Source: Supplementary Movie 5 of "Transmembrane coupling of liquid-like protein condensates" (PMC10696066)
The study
The authors make freestanding planar lipid membranes across the roughly 100 µm holes of electron microscopy grids, with no cells, and use them to study phase separation of membrane-bound proteins when one or both membrane surfaces are open to protein.

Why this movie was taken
It belongs to the experiments in which spacers lift the grid off the coverslip so that protein in the buffer can reach both sides of the membrane. The protein is the histidine-tagged RGG domain of LAF-1 (1 µM), which binds nickel-bearing lipids in the membrane. Green is Atto 488 on RGG; brighter means more protein. Both membrane faces contribute to the same green channel. The membrane is DOPC with DGS-Ni-NTA (25 mol% in the movie legend, 15 mol% in the matching figure legend) and 0.5 mol% Texas Red-DHPE, a lipid dye not shown here. Buffer: 25 mM HEPES, 100 mM NaCl, pH 7.4. Single panel, spinning disk confocal; printed clock 0 to 98 s, 50 frames, about 2 s apart. The delay between protein addition and 0 s is not stated. Scale bar 2 µm.

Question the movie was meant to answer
When protein can bind both sides of the membrane, how do the positions, sizes, shapes and brightness of the protein regions change over time, if at all?

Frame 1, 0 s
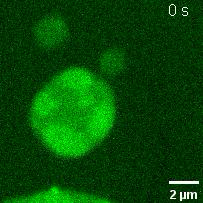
LAF-1's RGG domain is a disordered protein segment whose weak attractions let it condense into liquid. Here its histidine tag anchors it to nickel-bearing lipids, so condensation happens in two dimensions: protein-rich regions coexist with a protein-poor surface, and their edges cost energy, which favours rounding and merging. Because tethered lipids diffuse within their own leaflet, each face can form its own protein layer. The bilayer separates the two layers, and the experiment asks whether they nonetheless influence each other's position.

The membrane has already phase separated by 0 s. RGG forms two faint, rounded domains about 2 µm across, a larger one nearly 6 µm wide, and part of another at the field's edge, all surrounded by protein-poor membrane. The large domain holds several brighter patches, mostly along its border with a smaller one inside, in a dimmer interior. That gives four protein levels, not three: above the surroundings, the faint domains carry about 55 brightness units, the interior about 95 and the patches about 150. Since 55 plus 95 makes 150, the simplest reading is that faint domains and interior are dense layers of unequal density, probably on opposite faces, and that the patches are where both overlap. One channel cannot say which face is which, however, and denser or thicker protein on one side could also look brighter. If the patches are fluid overlaps, they should move, fuse or spread.

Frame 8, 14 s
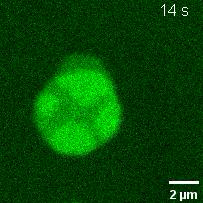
The two faint domains are being drawn onto the large one, and the outcome supports the overlap reading. The nearer domain touches its rim by 2 s, deforms into a shoulder at 4 s and is no longer separate by 8 s. Over the same period the adjacent bright patch widens and joins the small inner patch. The second domain makes contact around 10-12 s, and by 14 s it is a faint cap continuous with that enlarged patch.

Had the incoming protein simply fused with the dim layer on the same face, the dim area should have grown. Instead the bright area grew, so these domains probably lie on the opposite face, fusing with the patch's layer there and brightening where the two faces overlap. Such capture suggests that overlap is energetically favoured across the bilayer, though chance encounters followed by fusion could contribute. The fusing and reshaping within seconds shows fluid protein layers. The other three main patches stay separate, while the domain at the field's edge drifts out of view.

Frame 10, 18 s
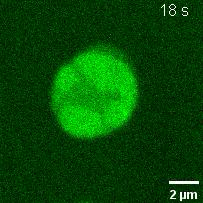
The two protein layers are moving further into register across the bilayer, and the overlap regions on one side of the large domain are fusing. The faint cap, where probably only the opposite face carried dense RGG, shrinks at 16 s and is a thin fringe by 18 s, while the bright patch beside it widens. That fits single-face protein becoming double-face overlap, either because the cap slides inward or because the large domain's layer spreads beneath it. The combined outline shortens along its longest axis from about 6.8 to 6.5 µm, as edge tension would drive.

The enlarged patch also joins its neighbour. At 16 s a dim gap still largely separates them; by 18 s a bright bridge runs along the shared rim, leaving a dim notch on the inner side. Fusion within about 2 s again indicates a fluid layer. The other two patches remain distinguishable, though the gaps beside them are narrow. The whole assembly also drifts about 1 µm, keeping its patches together, so this is probably bulk membrane motion.

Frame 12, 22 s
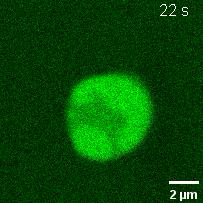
The opposite-face RGG layer is consolidating into one arc around the large domain, so double-face overlap now follows most of its border. At 18 s a dim gap still separates a third patch from the merged pair. By 20 s a bright bridge joins them along the shared rim, and by 22 s the bridge is broader, leaving only a shallow inner dent. The earlier bridge also widens, from roughly 1 to 1.6 µm, and its notch smooths, as edge tension would drive in a fluid layer. Fusion again starts at the rim, suggesting that the two layers' edges prefer to coincide.

The single-face fringe thins further, yet the domain's longest axis stays near 6.4 µm. The two layers are therefore close to register along that side, but the combined shape has not yet relaxed. The fourth patch remains distinct across a narrow dim gap, and the interior still probably carries dense protein on one face only. The assembly drifts about 2 µm as a unit, so the movement does not separate the two layers.

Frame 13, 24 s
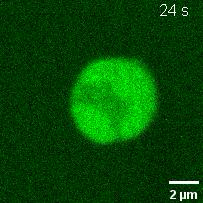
The RGG layers are mainly rounding up over these 2 s, and no new fusion occurs. The flattened side beside the interior's opening to the rim bulges outward and the longest axis shortens slightly, leaving the outline about 6.3 by 5.8 µm, as edge tension would drive in a fluid layer. Little single-face fringe remains outside the arc.

The fourth patch still keeps a narrow dim gap from the arc's end and a wider one on its other side. Where the narrow gap meets the rim, the outline is slightly notched. This probably means that the dense layer on the large domain's face is less extended where it lacks a partner across the bilayer, another hint of coupling, though the notch is near the resolution limit.

The dim interior persists, probably because the opposite face has too little dense protein to cover the whole domain. Fusion alone would only rearrange the overlap; enlarging it would take more dense protein on that face. The assembly drifts roughly another 1 µm intact.

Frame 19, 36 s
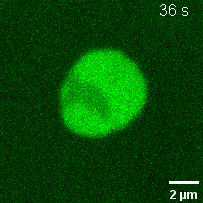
The opposite-face RGG layer probably finishes joining its large patches here: the fourth patch fuses with the end of the arc, so double-face overlap now forms one horseshoe around most of the large domain. A thin dim gap still reaches the rim at 28-30 s. It begins to close there at 32 s, is bridged by about 34 s, and by 36 s the bridge is broad. This is again a fluid fusion starting at the shared edge, which fits the edges of the two layers preferring to coincide. The arc's inner border also smooths.

The overlap also grows, from about 15 to 17 µm², while the single-face area shrinks by roughly a quarter and the combined outline stays the same size. Closing the gap accounts for some of this, but no domain is captured, so the opposite face is probably still gaining dense protein from the membrane around it or the buffer. The remaining pocket opens to the rim on one side, where a small bright spot, probably a separate overlap island, appears from 30 s. The outline flattens along this side from 26 s, so the rounding at 24 s did not last. Probably the large domain's layer is pulled in where it lacks a partner, or the reshaping overlap deforms it. A shallow dent still marks the new junction.

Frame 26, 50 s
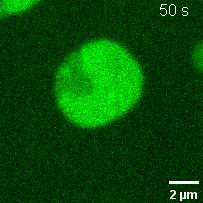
The opposite-face RGG layer is filling in the horseshoe from its closed end, as edge tension would shorten the concave inner border of a fluid. The newest bridge thickens from roughly 1.2 to 2.4 µm, and the pocket where probably only the large domain's face carries dense protein shortens and loses about a quarter of its area, while its opening onto the rim stays wide. Rearrangement is not the whole story: overlap grows from about 17 to 18 µm² and becomes slightly brighter, although the outline keeps its area, the pocket keeps its brightness and nothing is captured. More protein is therefore probably joining the opposite face, from the membrane around it or the buffer.

The dent at the last junction is gone by about 40 s, within seconds of that fusion, whereas the pocket's retreat is slower. The outline remains flattened beside the opening, still the side with least overlap, and is about 6.3 by 5.5 µm at 50 s. The small brighter spot on that rim recurs as the domain turns, so it is probably a separate overlap island.

The assembly turns and drifts intact. Another domain enters from 38 s as bright as the overlap, so it is probably enriched on both faces; a dimmer, probably single-face domain appears by 50 s. Neither touches the assembly.

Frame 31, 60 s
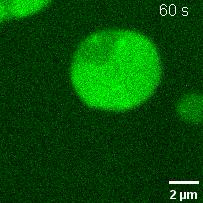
The opposite-face RGG layer has largely stopped filling the horseshoe, and the assembly mainly turns as a unit. The single-face pocket rotates roughly 35-40° with the surrounding overlap, so bulk membrane motion carries both layers without pulling them out of register. Overlap gains only about 2% in area, and the pocket stays a little over 2 µm deep, while its rounded inner end becomes more wedge-like. With the sharp concavity relaxed, edge tension probably has less left to drive, and opposite-face protein remains too scarce to cover the domain.

The faint rim spot persists and turns with the assembly by about the same angle, which favours a small overlap island over noise. The outline is still slightly flattened, near 6.2 by 5.5 µm, so it is not fully rounded.

The dim, probably single-face domain closes its gap with the assembly from about 3 to 1.8 µm without touching or brightening. The drift alone does not show attraction. The bright neighbour now shows a dim band, so its overlap may also be incomplete.

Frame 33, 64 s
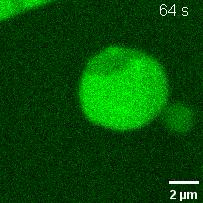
The small, probably single-face RGG domain has come almost or just into contact with the assembly. Its gap closes from about 1.8 to 0.5 µm by 62 s and nears the resolution limit by 64 s, with faint signal between the edges. It stays round, dim and about 2 µm wide, so neither fusion nor overlap has visibly begun. The approach alone cannot separate attraction from flow. Its brightness is a better guide to its face: it is clearly dimmer than the pocket and matches the two domains captured earlier, so it probably belongs to the opposite-face layer as they did.

Within the assembly, the opposite-face layer is reshaping without growing. The single-face pocket becomes shallower (by about 0.3 µm) and spreads along the rim, and one overlap arm now ends short of the rim. A fluid edge shortening its concavity would do this with a fixed protein supply. The rim spot turns with the assembly and now sits at a slight outward corner between flatter, dim stretches, which hints that overlap locally holds the large domain's edge out.

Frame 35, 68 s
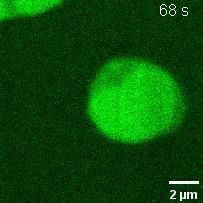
The small RGG domain has been captured within seconds, probably joining the opposite-face layer as the two earlier domains did. By 66 s it no longer stands apart but spreads along the rim as a faint crescent. By 68 s only a thin fringe remains around a new bulge, and the combined outline has stretched to about 6.5 µm along that axis. Bright overlap has grown by about 1 µm² and extends into the bulge, so the large domain's own layer is probably spreading beneath the new protein, bringing the faces into register. This third similar capture strengthens the case for coupling, though the contact itself could still have been brought about by flow.

The single-face pocket changes too. Its opening widens slightly at 66 s, then narrows at 68 s as one overlap arm regains the rim. Extra opposite-face protein would help close it, but fusion may simply have reshaped the fluid layer. The rim spot is now fainter and close to that arm; whether they have joined is unclear.

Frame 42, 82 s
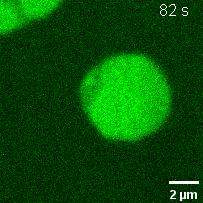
The captured RGG domain has come almost fully into register with the assembly, and the opposite-face layer is relaxing from a horseshoe into a nearly complete disc. The single-face fringe is scarcely visible by 70-72 s, and the bulge rounds away by about 76 s, shortening the outline from roughly 6.6 to 6.1 µm. Relaxation within seconds again fits a fluid driven by edge tension.

On the opposite side, the single-face pocket shrinks from about 2 to 1.2 µm deep, leaving a shallow rim crescent. Its inner border straightens early, so the overlap no longer has a marked concavity to shorten. The captured protein probably helped cover more of the domain, though rearrangement may contribute.

The rim spot did not join the overlap arm around 68 s: it persists inside the crescent as a small island, separated by a dim gap that is narrow but not clearly closed at 82 s. A shallow outer notch beside it again suggests that overlap supports the large domain's edge. The assembly rotates with its pattern intact.

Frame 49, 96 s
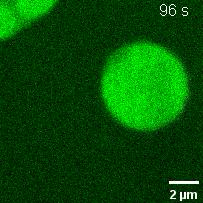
The opposite-face RGG layer probably absorbs its last overlap island, bringing the two layers almost into full register. At 86 s the island still stands apart beside a notch in the rim. It blurs at 88 s, is faintly recognisable again at 90 s, and can no longer be told apart by 92 s, when overlap extends along that side and leaves a smaller dim patch. That fits fusion with the nearby overlap rather than a single sharp event at one frame. The notch then smooths and the outline rounds to within about 0.2 µm of circular, as edge tension would drive.

The single-face region fluctuates but persists, ending as a faint rim crescent less than 1 µm deep. The opposite-face layer is therefore probably still slightly smaller than the large domain, and the mismatch gathers on one side instead of forming an even ring. This again suggests that the layers' edges prefer to coincide.

The assembly drifts and turns intact. The neighbour keeps its dim band between bright lobes, so its overlap probably remains incomplete.

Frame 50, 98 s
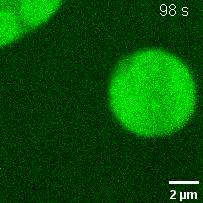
The two RGG layers keep their near-complete register, with no new fusion or separation in these last 2 s. The assembly and its neighbour move roughly 0.7 µm in the same direction, as bulk membrane flow would carry them, and the layers stay aligned. The outline remains nearly circular, about 6 µm across. The faint rim crescent, where probably only the large domain's face carries dense protein, also persists, so opposite-face protein still falls slightly short of full coverage. The dim stripe through the centre is not a property of the protein: it stays in one place in the field as domains pass through it and also dims the bare membrane, so the overlap is uniform there.

Over 98 s, scattered overlaps and captured domains have become one nearly uniform, rounded double-face domain, and overlap has grown from about 9 to 22 µm². Edge tension explains the fusion and rounding within each layer, but the repeated matching of edges across the bilayer points to coupling between faces. One channel cannot prove which face holds which layer, or show how they couple.

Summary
LAF-1's RGG domain is held on nickel lipids and condenses into fluid, two-dimensional layers on a membrane exposed to protein on both faces. Four brightness levels appear: surroundings, faint small domains, a brighter interior and bright patches. The faint and interior signals add up to that of the patches, so the two faces probably carry dense layers of unequal density that overlap in the patches. At 0 s one roughly 6 µm domain carries several patches, mostly along its border, with two faint domains nearby. The large domain captures both by 14 s. Its patches then fuse along the rim, forming an arc by 22 s and a horseshoe by 34-36 s, which fills inward until about 50 s. A third faint domain is captured at 64-68 s and comes into register by about 82 s. The last overlap island is lost by 92 s, leaving a nearly uniform disc about 6 µm across with a thin dim crescent. Edge tension explains the fusion and rounding within each layer; the matching of edges suggests coupling across the bilayer.

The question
The protein regions change throughout. Faint domains move onto the large domain, patches fuse and round within seconds, and overlap grows from about 9 to 22 µm² (0, 22, 50, 68 and 98 s). The three captured domains together covered nearly 9 µm², yet the combined outline gained only 2-3 µm². In the paper's movie of same-side fusion (Supplementary Movie 3), the outline instead grows by almost the whole area of the joining domain. The captured domains here therefore probably lay on the opposite face, as their brightness also indicates. The movie answers clearly how the regions changed, but only partly whether the faces are coupled. One channel cannot identify faces, drift may have caused the encounters, and registration stayed slightly incomplete.

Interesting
First, overlap follows the rim from the first patches to the horseshoe, and the final mismatch gathers on one side. Matching the two edges may save energy beyond overlap area alone. Confidence is low to moderate: capture at the rim could place protein there, and in Supplementary Movie 4 several small patches stay 1 to 4 µm inside a larger domain for 20 s. For lipid domains, theory offers both edge tension and suppressed membrane undulations as causes of registration, with undulations favouring large domains (PMC7198703). Labelling each face separately and comparing edge distances with simulations would test this.

Second, the outline flattens or dents where overlap is missing (22, 50 and 82 s), so the opposite layer may hold the edge outward. Confidence is low to moderate, because the dents are near the resolution limit. Contour fits in two-colour movies could compare coupling with edge tension.

Third, overlap grows by about 3 µm² and brightens by roughly 5% between 24 and 60 s, when nothing is captured, while the single-face level stays constant. The less dense face may still be gaining protein, perhaps helped by the layer across from it. I am moderately sure of the growth and unsure of its source. Washing out free protein, or bleaching the surroundings and watching for recovery, would separate supply from the buffer from supply along the membrane.

